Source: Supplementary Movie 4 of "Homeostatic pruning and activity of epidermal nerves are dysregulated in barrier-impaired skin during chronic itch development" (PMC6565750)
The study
The authors image the ear skin of living, isoflurane-anesthetised mice to learn how sensory nerve fibres in the epidermis behave over hours, and how they relate to the skin barrier in normal and barrier-impaired skin.

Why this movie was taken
It is part of the basic description of epidermal nerves in normal mouse skin (no barrier mutation, no treatment to damage the skin). Red is Nav1.8-tdTomato, a fluorescent protein filling Nav1.8-lineage sensory neurons, which include virtually all nerves entering the epidermis. Blue is Hoechst, injected into the ear skin to show keratinocyte nuclei. Single panel: a 3D rendering of an intravital image stack (probably multiphoton), 14 µm deep, inside a white bounding frame. A dashed square is drawn in the first frame; its meaning is not explained, but it probably marks a region of interest. The clock (h:mm:ss) runs from 0:00:00 to 3:24:00, about 3 min per movie frame on average; the methods give one stack every 90 s. Scale bar 10 µm.

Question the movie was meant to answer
Do nerve fibres in the normal epidermis change in shape or layout over a few hours, and if so, how and where?

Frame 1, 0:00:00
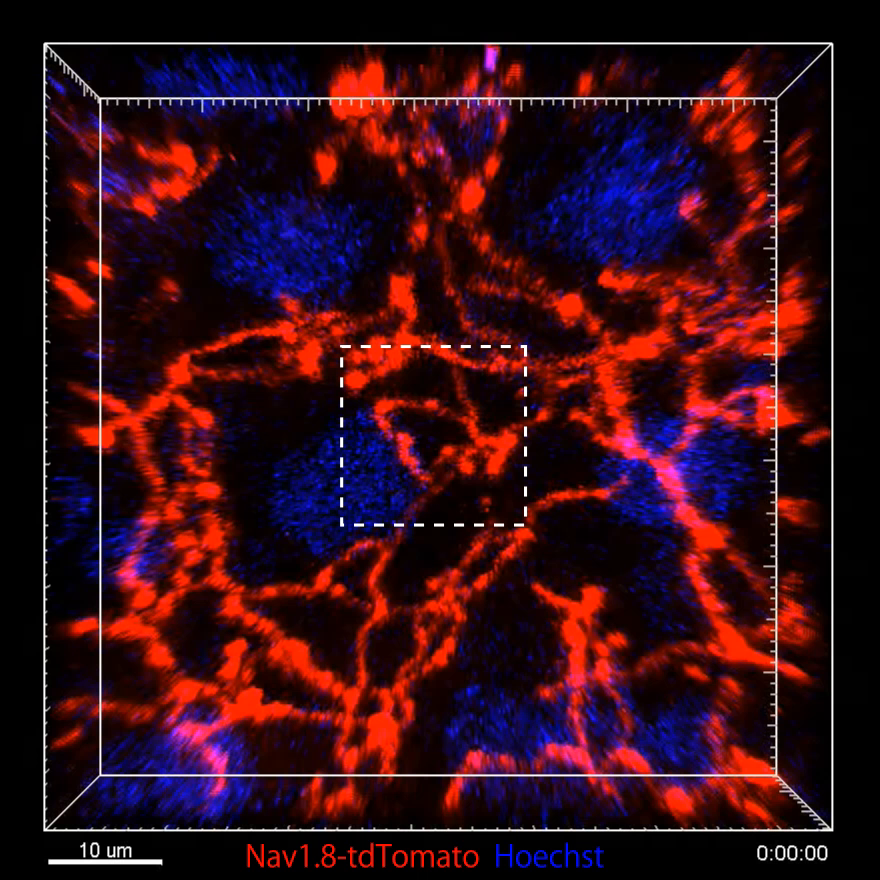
Free sensory endings thread between the living keratinocytes of mouse ear epidermis. Nav1.8-lineage neurons keep their cell bodies in ganglia outside the skin and send thin, mostly unmyelinated axons up through the dermis. In the epidermis these axons lose their Schwann-cell wrapping, branch, and end as sensors of pain, itch and temperature. Their surroundings keep moving, because keratinocytes rise, flatten and are shed. Tight junctions between upper granular cells seal the skin, so endings probably have to adjust constantly to stay positioned relative to that barrier. The experiment asks whether they do so within hours in healthy skin, by growing, retracting, branching or losing pieces.

At the start, the tdTomato-filled fibres form a dense, beaded network. Many branches curve around dark cell bodies with Hoechst-stained nuclei, as expected if they follow the spaces between cells; where fibre and nucleus overlap, they may lie at different depths. The nuclei are broad, about 12 µm, and widely spaced, suggesting flattened suprabasal keratinocytes. In the marked region, a hooked branch curls beside a nucleus and is not clearly free at either end: its upper arm faintly reaches a neighbouring fine branch, and its lower end approaches a beaded link to a larger fibre. A forked branch nearby does seem to end freely. Both are candidates for remodelling. The beads are probably varicosities; without fragmentation along whole fibres, nothing suggests widespread degeneration. One time point cannot show which tips are growing or retracting.

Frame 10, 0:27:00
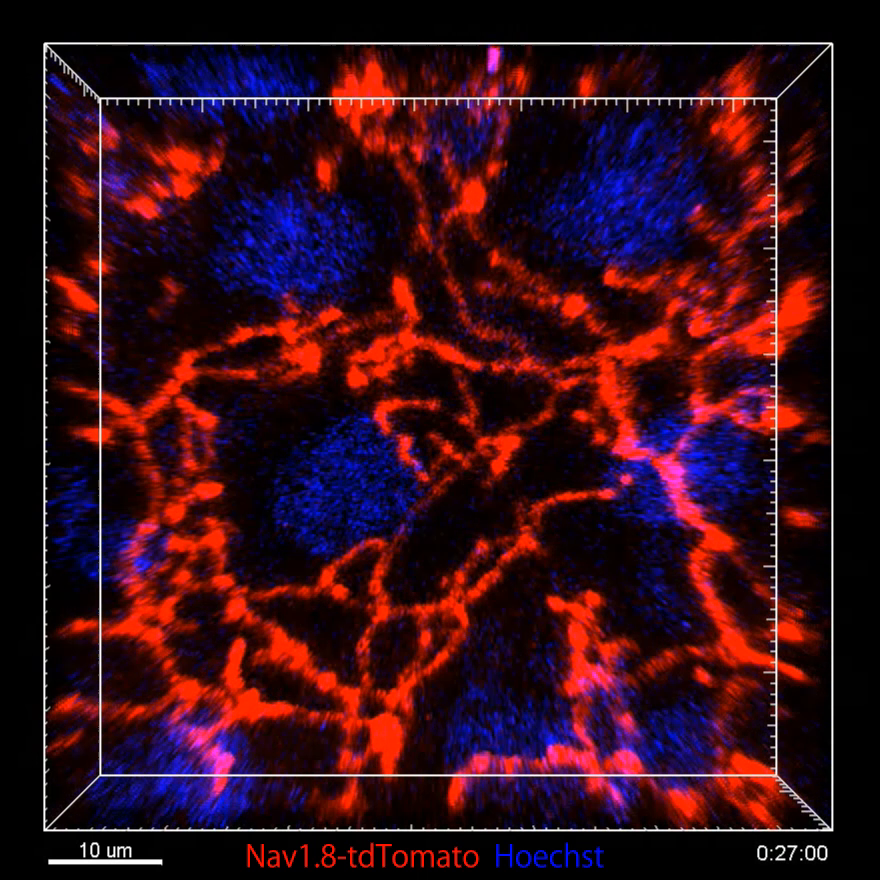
Within half an hour, the sensory endings remodel at their finest branches while the thicker fibres hold their course. Keratinocyte nuclei keep nearly the same positions, so tissue drift cannot easily explain these local changes. The forked ending gradually draws in one arm by roughly 2 µm, leaving a blunter, thicker tip. This looks like retraction, probably through local cytoskeletal disassembly, though tilting in depth could also shorten it.

Beside the central nucleus, the hooked branch keeps its bend and both of its faint attachments. The junction between its upper arm and the neighbouring fine branch dims and recovers within minutes, at about 0:09 and 0:15, so the thin spot at 0:27 does not show a break. The beaded link from its lower end to the larger fibre fluctuates in the same way, with no lasting gain. Axoplasm probably shifts along neurites close to the resolution limit.

The close-running strands below also rearrange into a clearer open loop. At another tip, over a nucleus nearby, a bright bead stands out beyond a thinned stretch that remains faintly visible; it is probably a varicosity, and nothing has been shed. Nothing suggests that whole fibres are degenerating.

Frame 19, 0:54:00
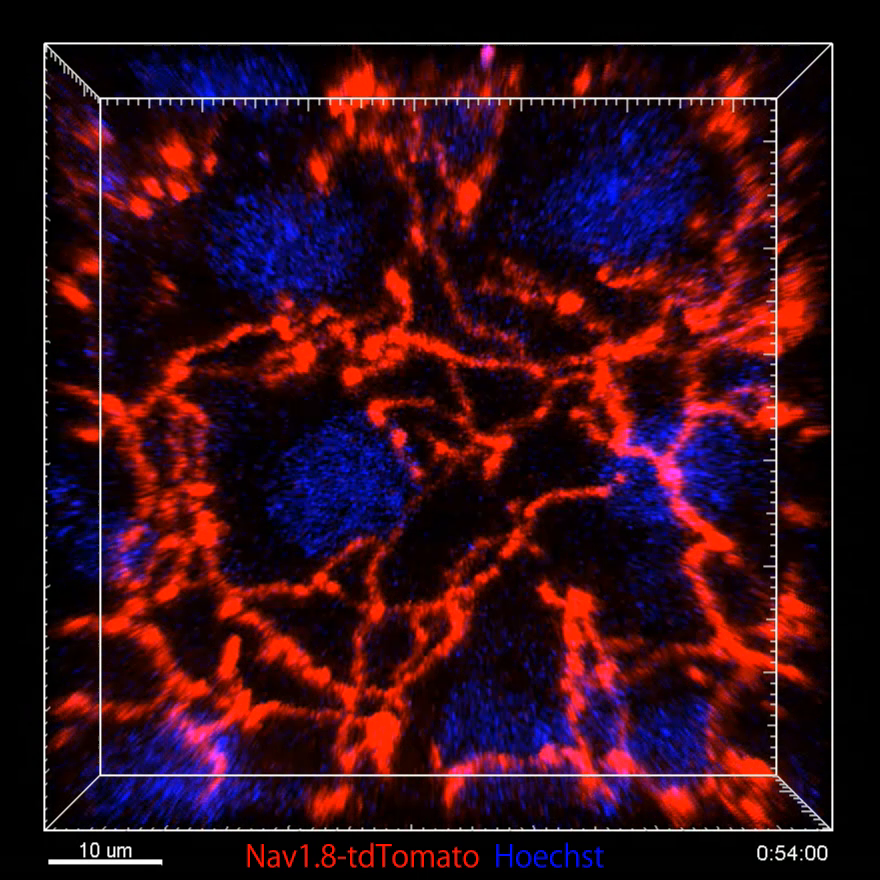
The finest sensory endings keep remodelling, and the hooked branch beside the central nucleus now beads as if it might be pruned. Its descending arm was an almost continuous strand at 0:27. It gathers into a round bead with a thin tail by about 0:39, and by 0:54 is a row of beads, while the bend and upper arm persist. Axoplasm is probably collecting in swellings as the thread between them thins, perhaps after local microtubule loss. A dim thread still joins the beads, so the arm has thinned and has not visibly been severed.

The link from the lower end of the hook to the larger fibre keeps flickering but is still present at 0:54, so the branch remains attached there. The forked ending pushes its shortened arm out again, coming close to its starting length at about 0:36 before shortening slightly; a single terminal can thus alternate between retraction and extension within minutes. The strands beneath this ending have separated further, whereas the thicker fibres hold their routes around nearly stationary nuclei. Change is therefore restricted to terminal twigs, and does not look like degeneration of whole axons.

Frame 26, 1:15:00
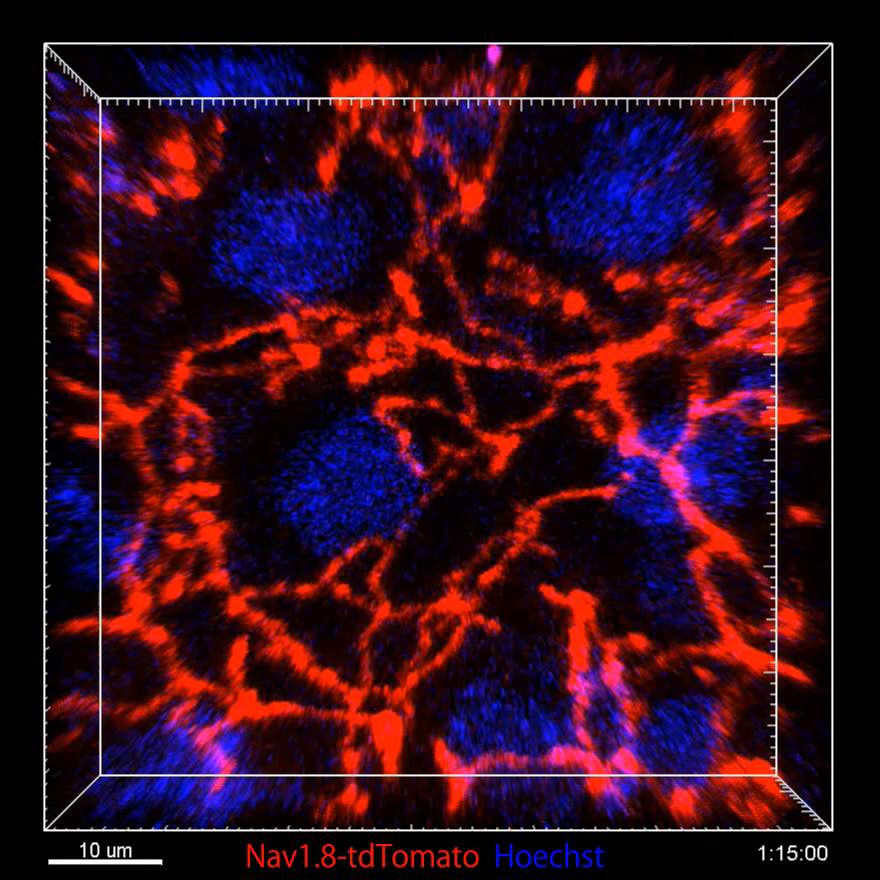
The hooked branch recovers from its beading, so this episode was reversible thinning and not yet loss. The descending arm beside the central nucleus, a row of beads at 0:54, is a continuous strand again by 1:12–1:15. This weakens my reading of pruning, since a severed piece would be unlikely to regain continuity; axoplasm has probably flowed back along the thread that held the beads together. The upper arm keeps its faint, fluctuating junction with the neighbouring fine branch, and nothing shows a new contact.

Two side branches appear. Below the central nucleus, the looped strands put out a twig of roughly 3 µm, visible only at about 1:12–1:15 and a candidate new sprout. Beyond the same nucleus, on the side away from the hook, a thick, knotted fibre begins a hanging side branch at about 1:06, roughly 2 µm long by 1:15. The strands beneath the forked ending spread slightly further, while the thicker fibres and nuclei barely move. The terminals therefore alternate between thinning and refilling, and add short branches, on a stable scaffold.

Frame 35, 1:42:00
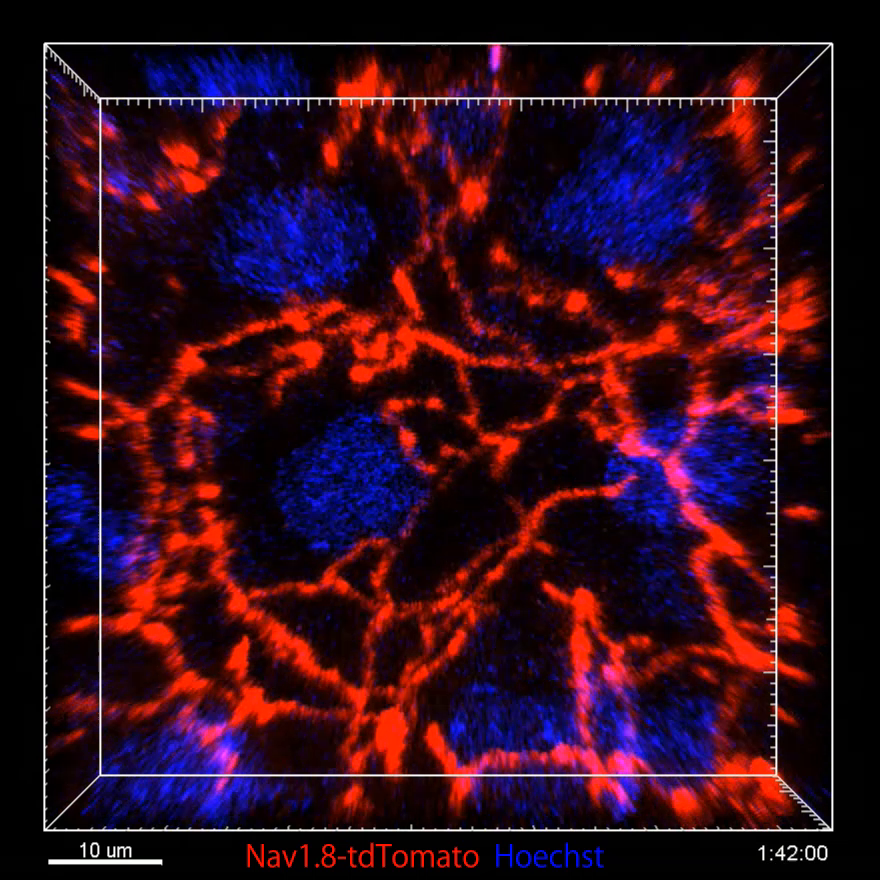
The terminal twigs gain and lose ground quickly over these 27 minutes. The side twig on the looped strands is withdrawn almost completely by about 1:21–1:24, but from 1:30 a faint stub pushes out at the same place, about 1 µm long by 1:42. This fits exploratory protrusions launched repeatedly from one site. The bright junction at its base has thinned, leaving strands that run more nearly parallel.

At the top of the looped strands a second twig, only a small bump before, lengthens from about 1:24 into a slanting branch of roughly 3 µm by 1:42. The hanging branch beyond the central nucleus also persists.

The hooked branch weakens. It beads again, with a bright swelling on its descending arm, and from about 1:39 its upper arm stops short of the neighbouring fine branch in every time point. Earlier dips at this junction recovered within minutes, so this may be the first real loss of an attachment, although a small depth shift could also open the gap.

Meanwhile the small triangular loop beneath the central nucleus, the thicker fibres and the nuclei barely change, so instability remains confined to the finest branches.

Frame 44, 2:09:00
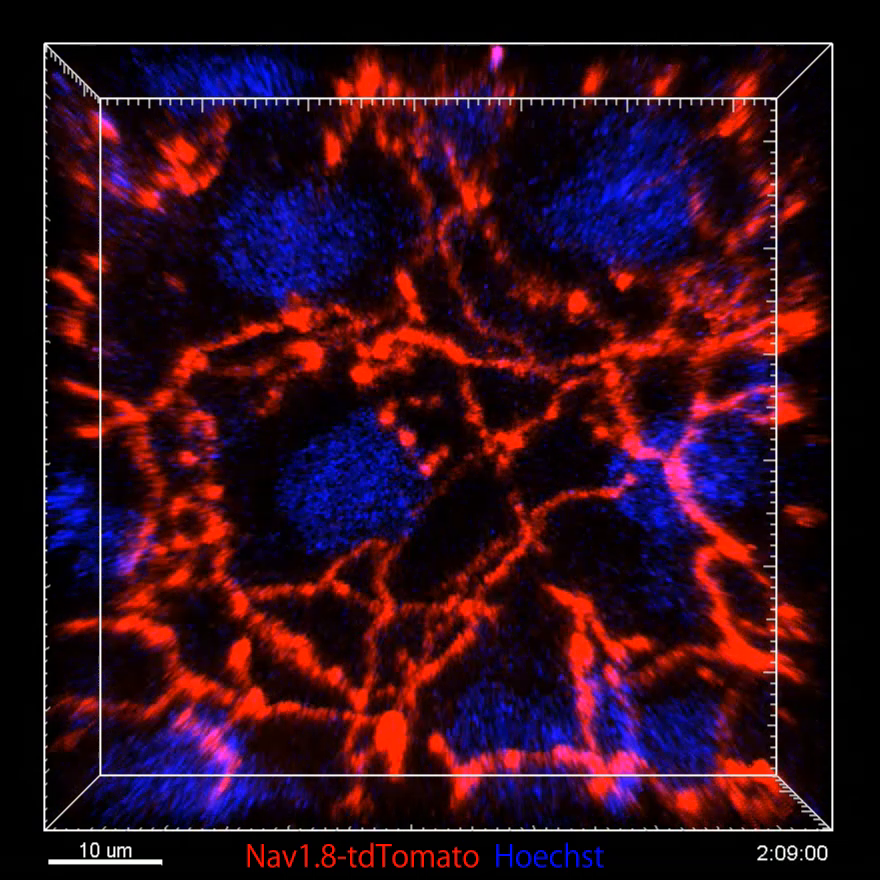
The hooked branch loses its second attachment and then breaks up more completely than at 0:54, so pruning becomes a serious possibility. Its descending arm beside the central nucleus first refills into a nearly continuous strand by 1:54. Around the same time the link from its lower end to the larger fibre fades, between about 1:51 and 2:00, and the gap at the upper arm does not close. By 2:00 the strand has become round beads, one of them at the former bend, which stay in almost the same places through 2:09, while the upper arm dwindles to faint fragments.

The switch within about six minutes suggests that axoplasm rapidly gathers into swellings as the neurite between them thins, probably through local cytoskeletal failure or membrane tension. A branch cut off at both ends could no longer be refilled by its parent, which would fit this fuller breakup. Severing remains unproven: this arm has regained continuity before, and hidden threads may still join the beads.

Other terminals extend. The forked ending, now a single leaning arm, stretches by about 2 µm between 1:48 and 2:06, then shortens at 2:09; the stub on the looped strands grows to roughly 2 µm. The triangular loop, thicker fibres and nuclei persist, so tissue-wide injury or drift is an unlikely cause.

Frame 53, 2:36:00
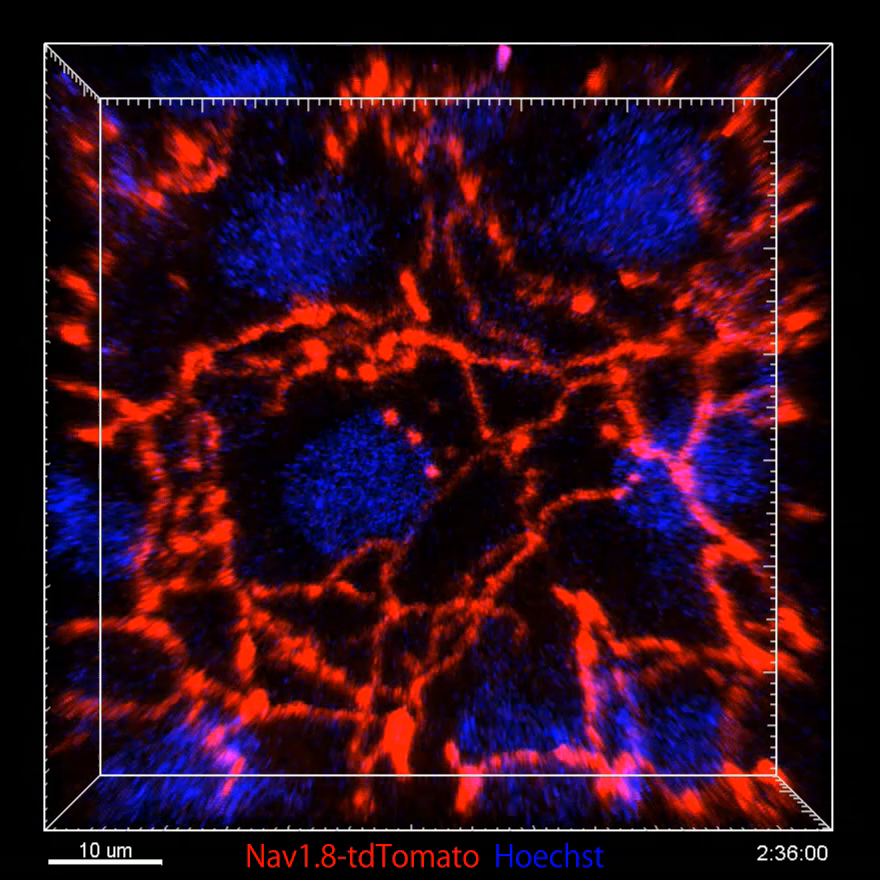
Sensory endings now grow and break down at the same time on neighbouring twigs. From the looped strands below the central nucleus, a stub barely 2 µm long lengthens to roughly 5 µm between 2:12 and 2:27, carrying a bead at its tip. It then curves downward and thins by 2:36 but is still present. Its stepwise advance favours real outgrowth over a depth shift. The swollen tip is probably a small growth-cone-like ending, driven by actin and supplied with axoplasm from behind, although no cytoskeleton is labelled. The slanting twig at the top of these strands also lengthens and straightens, to roughly 5 µm by 2:36, toward the blunt end of the larger fibre in the marked region. That end is meanwhile losing its own short arm and rounding into a single bead. A gap remains between the two, so there is no sign of contact.

The hooked branch moves the other way: its remaining fragments fade, leaving three isolated beads beside the nucleus. They have not rejoined for over half an hour, which strengthens the case for pruning, though hidden threads remain possible. Thicker fibres and nuclei barely move, so local growth and loss are remodelling the terminals without rerouting the network.

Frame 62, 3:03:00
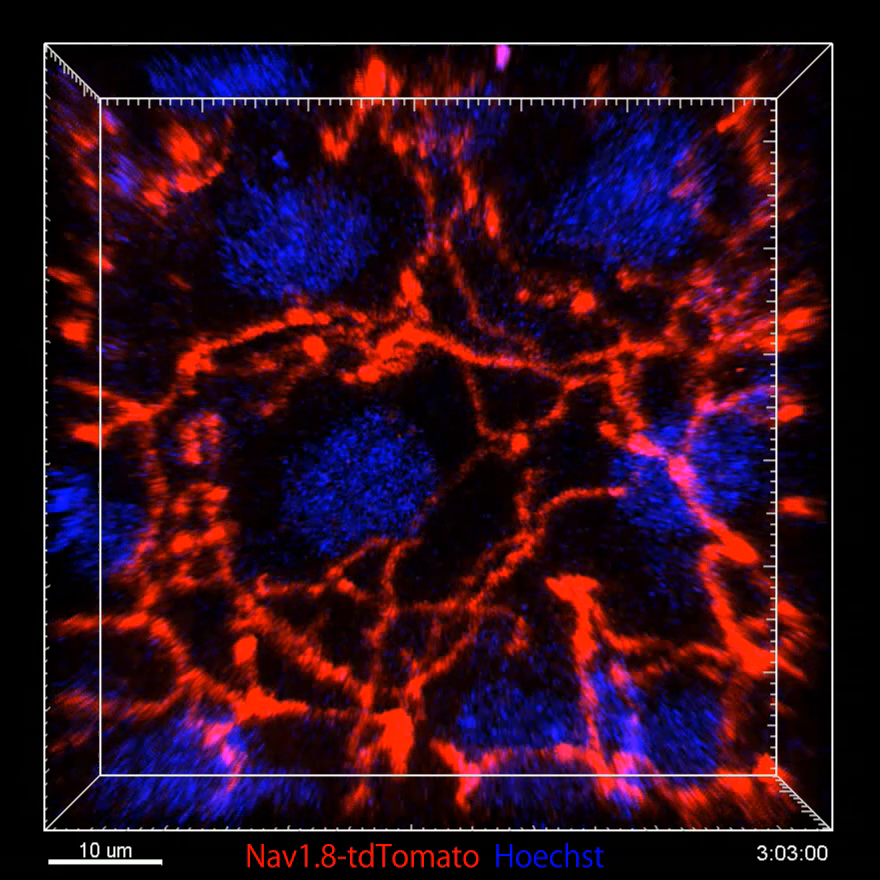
The hooked branch is now gone: its last remnants are cleared one after another, the strongest evidence so far for true pruning. The middle bead beside the central nucleus dims first, mostly by about 2:48; the lowest follows by about 2:54, and the bead at the former bend last, by 3:03. None visibly slides back toward a parent fibre, and nothing refills. Neighbouring fibres dim only modestly and the nucleus stays put, so bleaching or drift is unlikely. The fragments were probably severed and then broken down in place. Keratinocytes or Langerhans cells may have engulfed them: epidermal cells clear neurite debris in larval zebrafish and flies, whereas Langerhans cells take up most axon debris in adult zebrafish epidermis [PMC10110399]. Drawback through unseen threads is not excluded.

Growth continues elsewhere. The thick, blunt ending toward the lower nuclei, the one that drew in an arm early on, puts out a short second arm from about 2:48 and is T-shaped by 3:03. The curved sprout from the looped strands persists faintly, already outlasting the earlier withdrawn twig, as do the upright twig above them and the hanging branch beyond the central nucleus. Terminals are thus lost and extended independently on a largely stable scaffold.

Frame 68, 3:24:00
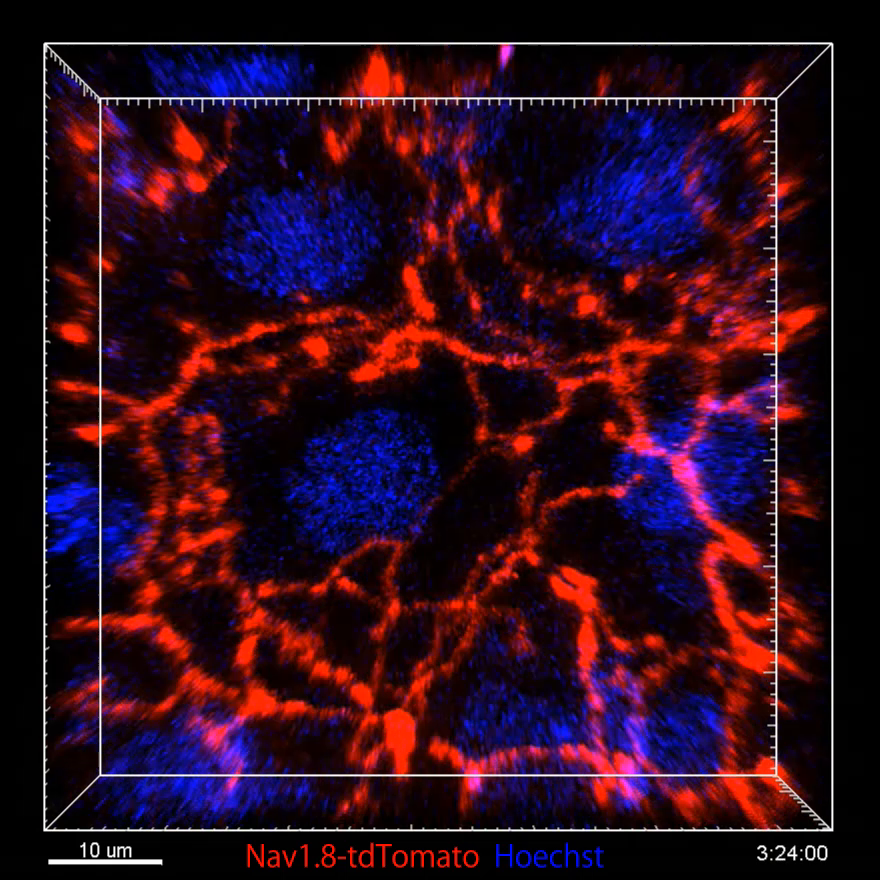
Sensory endings are still reshaping at their tips as the recording closes. The blunt ending near the lower nuclei loses its T shape by about 3:12. Its arm on the far side from the looped strands draws in or swings round, and the tip becomes two short, close prongs aimed at those strands, as if actin-rich protrusions were being redirected; this arm was therefore not lasting growth. A narrow gap remains at 3:24, so there is no sign of contact.

Its thin side branch, which seemed to run on to the neighbouring thick fibre, now ends short, either because it thinned or because overlapping strands separated. Another free ending, over the nucleus nearby, shows its faint, beaded tip again after it almost vanished at 3:03; this tip has brightened and dimmed throughout the recording, so it is probably a fluctuating varicosity and not new growth.

The hooked branch has not returned in the twenty minutes since its last remnant faded, supporting pruning, while the curved sprout, the upright twig on the looped strands and the hanging branch persist, some faintly. Over 3.4 hours, normal epidermal nerves thus remodel their terminals while the larger branches and surrounding keratinocyte nuclei stay in place; how this relates to the barrier cannot be judged here, because tight junctions are unlabelled.

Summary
Nav1.8-lineage sensory axons form a branching network between epidermal keratinocytes, ending in fine, beaded tips. Over 3.4 hours the thicker fibres largely kept their routes, while individual terminals changed independently. The hooked branch beside the central nucleus beaded by 0:54, refilled by 1:15 and beaded again by 1:42. Its upper junction was lost from about 1:39 and its lower link between 1:51 and 2:00; after one more brief refill it broke into beads at 2:00. Three remained at 2:36; all had essentially faded by 3:03, and none returned by 3:24. This is probably pruning followed by debris clearance.

Meanwhile, the looped strands below that nucleus put out a short-lived twig near 1:15, then from the same place a stub that became a roughly 5 µm sprout by 2:27 and persisted faintly. A second twig, at their upper end, grew from about 1:24 to roughly 5 µm and lasted, as did a hanging branch beyond the nucleus from about 1:06. A blunt ending repeatedly extended and drew in its arms. Local cytoskeletal changes probably drive this, though none was labelled. Nuclei shifted by only about 1 µm, together with the fibres, which argues against tissue movement as the cause.

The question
Yes: nerve fibres in this normal epidermis change within hours, mainly at their finest branches, by extending, retracting, beading and disappearing. The movie answers whether and where clearly, and how only partly. The best evidence is the hooked branch at 0:00, 0:54, 1:15, 2:00, 2:36 and 3:24: present, beaded, refilled, broken up, reduced to three beads, absent. Growth rests on the sprout at 2:12–2:27 and the two lasting side branches. The larger layout is similar at 0:00 and 3:24.

Severing is likely but unproven, since threads may be too thin to see and depth shifts can mimic small changes. One small field cannot give rates, and without labelled tight junctions the movie cannot relate pruning to the barrier. In a companion movie of control epidermis with ZO-1-Venus, many fine branches break into beads as a new ZO-1 line strengthens nearby, so a barrier-linked trigger is plausible here too.

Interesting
Beading was reversible while the hooked branch was attached, and irreversible once both attachments had faded. Loss of supply from the parent may turn a recoverable state into a committed one. I am moderately sure of the sequence, but not of the mechanism. In a companion movie of control epidermis, GCaMP3 brightens in a still-continuous ending, which then beads and disappears, so a calcium rise may mark commitment. Imaging calcium through both reversible and final beading, with and without SARM1, would test this.

The last beads faded in place, one after another. Keratinocytes or Langerhans cells may engulf them; this is a guess, as neither cell's membrane is labelled. In adult zebrafish epidermis Langerhans cells do most of this work [PMC10110399]. Labelling both membranes, with a pH-sensitive axonal reporter, would show uptake; depleting Langerhans cells would test their role.

While the hooked branch broke up, the upper twig of the looped strands lengthened toward the same marked region and stopped short of the larger fibre. Neighbouring terminals might compensate for lost ones, but my confidence is low: the twig began before the final breakup, and there is one example. Laser removal of single terminals, followed by tracking of neighbours, would test it.

